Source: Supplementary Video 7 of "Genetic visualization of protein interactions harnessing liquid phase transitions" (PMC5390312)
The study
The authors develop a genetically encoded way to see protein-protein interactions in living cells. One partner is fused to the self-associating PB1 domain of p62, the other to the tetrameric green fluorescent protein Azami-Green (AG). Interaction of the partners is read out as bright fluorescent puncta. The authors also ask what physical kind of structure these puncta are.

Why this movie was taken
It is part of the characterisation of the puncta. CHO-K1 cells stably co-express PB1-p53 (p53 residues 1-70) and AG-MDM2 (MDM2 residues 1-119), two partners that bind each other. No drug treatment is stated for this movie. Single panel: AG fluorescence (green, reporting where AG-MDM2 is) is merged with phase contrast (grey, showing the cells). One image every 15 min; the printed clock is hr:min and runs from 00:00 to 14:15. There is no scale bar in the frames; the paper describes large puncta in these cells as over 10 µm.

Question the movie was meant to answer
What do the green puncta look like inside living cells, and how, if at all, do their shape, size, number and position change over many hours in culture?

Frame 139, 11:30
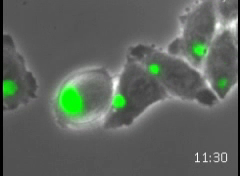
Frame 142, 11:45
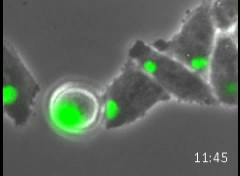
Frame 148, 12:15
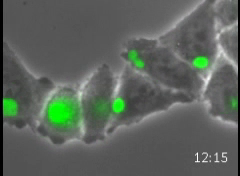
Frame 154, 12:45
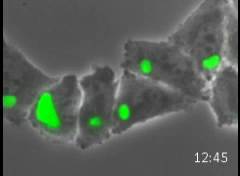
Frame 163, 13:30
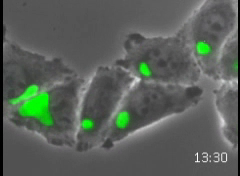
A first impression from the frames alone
One daughter inherits almost the whole large assembly. The frames show the body well off centre in the rounded cell at 11:45. At 12:00 it lies almost entirely in one of two daughters, while the sister shows only faint haze and later a small punctum. A protein pool stored in one undivided body is thus shared in an almost all-or-none way, which could make sisters differ strongly in reporter or sequestered-protein content. Unequal inheritance of aggresome-like inclusions is known in mammalian cells. A soft, reversible designed assembly behaving the same way is the notable part.

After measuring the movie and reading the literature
One daughter cell gets most of the droplet
In the one division seen of a hamster cell with a single large artificial protein droplet, one daughter kept roughly nine tenths of the visible protein, while two neighbouring cells that each held two droplets passed one droplet to each daughter.

What could not be tested comes first. Only one cell with a single large body divides in view, there is no centrosome or spindle marker and no z-stack, and no other opened movie offers a comparable division. The cause of the unequal split is therefore inferred.

The split itself is clear. These CHO-K1 cells hold a two-part reporter in soft droplets. One cell's material, in several pieces at times during the first five hours, had become one crescent by 09:00. At 11:30 and 11:45 it sits off centre in the rounding cell. At 12:00 the bright core is in the left daughter. The sister has haze that exceeds blur: 25-28 units at 32-40 px on its side, 0-5 on the others. The haze becomes a separate lobe at 12:15 and a punctum at 12:30. Its total is level from 12:15 to 13:00, so most was probably inherited, although it rises by about a quarter later. The sister's share is 10-14% of displayed signal and 7.5-17% of area; depending on threshold, 4-20%. Clipping of the large body understates the imbalance and a touching neighbour may overstate it. A dim dissolved pool cannot be measured.

Two other divisions were followed. Both mothers carried two droplets and gave one to each daughter. The smaller droplet's share hardly changed: 37-41% before and 38-45% after in the middle cell, with one image spoiled by a merged neighbour; 24-28% before and 20-26% after in the upper-right cell. So two droplets need not mean equal shares. The simplest reading is that droplets pass largely intact to the side where they lie. Tethering to spindle poles would also fit, since each pair lay at opposite sides.

The paper calls large puncta 'fissionable upon cell division'. Fig. 5c, cut from this movie, arrows the two-droplet middle cell and stops at 11.3 h, before the unequal division. Those droplets had been separate since about 05:45. Fig. 3 and Supplementary Figs 1, 4 and 5 do not treat division. The unequal event is in the deposited movie but not reported in what was read.

The biology is familiar: aggresomes pass to one daughter in hamster and human cells (PMC1750924), and aggregate fusion forces one heir in fission yeast (PMC4061010). What remains new is the material, a designed liquid-like droplet, in one division.

Next test: unsaturated z-stacks with a centrosome marker, many divisions sorted by droplet number and size at mitotic entry.

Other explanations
1. Centrosome-tethered, aggresome-like inheritance (about 15%). For: body beside the nucleus; known for polyglutamine aggresomes; in 2 of 2 two-droplet cells the droplets lay at opposite sides and went one each, which two tethered poles would also give. Against: bodies deform, split and join. No marker, so not excluded.
2. Display or focus artefact, sister holding a comparable amount (about 5%). For: clipped overlay, zero offset, defocus at 12:00-12:15. Against: imbalance persists in focus 12:30-14:15 and at all six thresholds in a check. A dim pool below display zero is not excluded.
3. Sister's punctum mainly newly made (about 10%). Against: most signal is present at 12:15 and level for 45 min. For: a later rise of about 20-25%, which could be synthesis or focus.
4. Remnant as a pinched fragment, or as partly dissolved protein that re-condensed: undecided; whole-sister haze at 12:00 fits either.

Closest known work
Nearest: PMC1750924 (Rujano 2006; opened passages). Polyglutamine aggresomes in hamster O23 and HEK293 cells pass to one daughter by live imaging. Same: one perinuclear body, one mammalian heir. Differs: irreversible, vimentin-caged, centrosome-associated aggregate; sister described as free.
PMC4061010 (Coelho 2014; opened passages): in fission yeast, fusion of aggregates into one unit forces asymmetric segregation, with no pole bias; proposed as a general mechanism. Same logic; differs in organism, material, sample size and model.
PMC8508713 (review in a check, not opened): regulated cortical condensates in neural stem cells.
Left as new: only that the body is a designed liquid-like droplet, seen in one division. Nine searches of open titles and abstracts found no such report.

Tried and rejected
- 'Two droplets give equal shares': rejected by; one of two such divisions is about 3:1, because the droplets were already unequal.
- Sister haze as mere blur of the large body: rejected by the directional profile and separate lobe.
- Strict all-or-none: rejected; sister holds about a tenth.
- Strong growth of the sister's punctum (E>60 sum 12.2k to 20.6k): mostly dropped, since its watershed total rises only about 20-25% after 13:00.
- Upper-right ratio as too unstable to use: that was a threshold effect; watershed totals are steady at 20-26%.
- Repeated-frame artefact: frames are held in groups, but the event spans distinct images.
- Left-edge division around 08:00-08:45: cut by the frame edge.
- Videos 6 and 9 as replicates: no usable divisions.

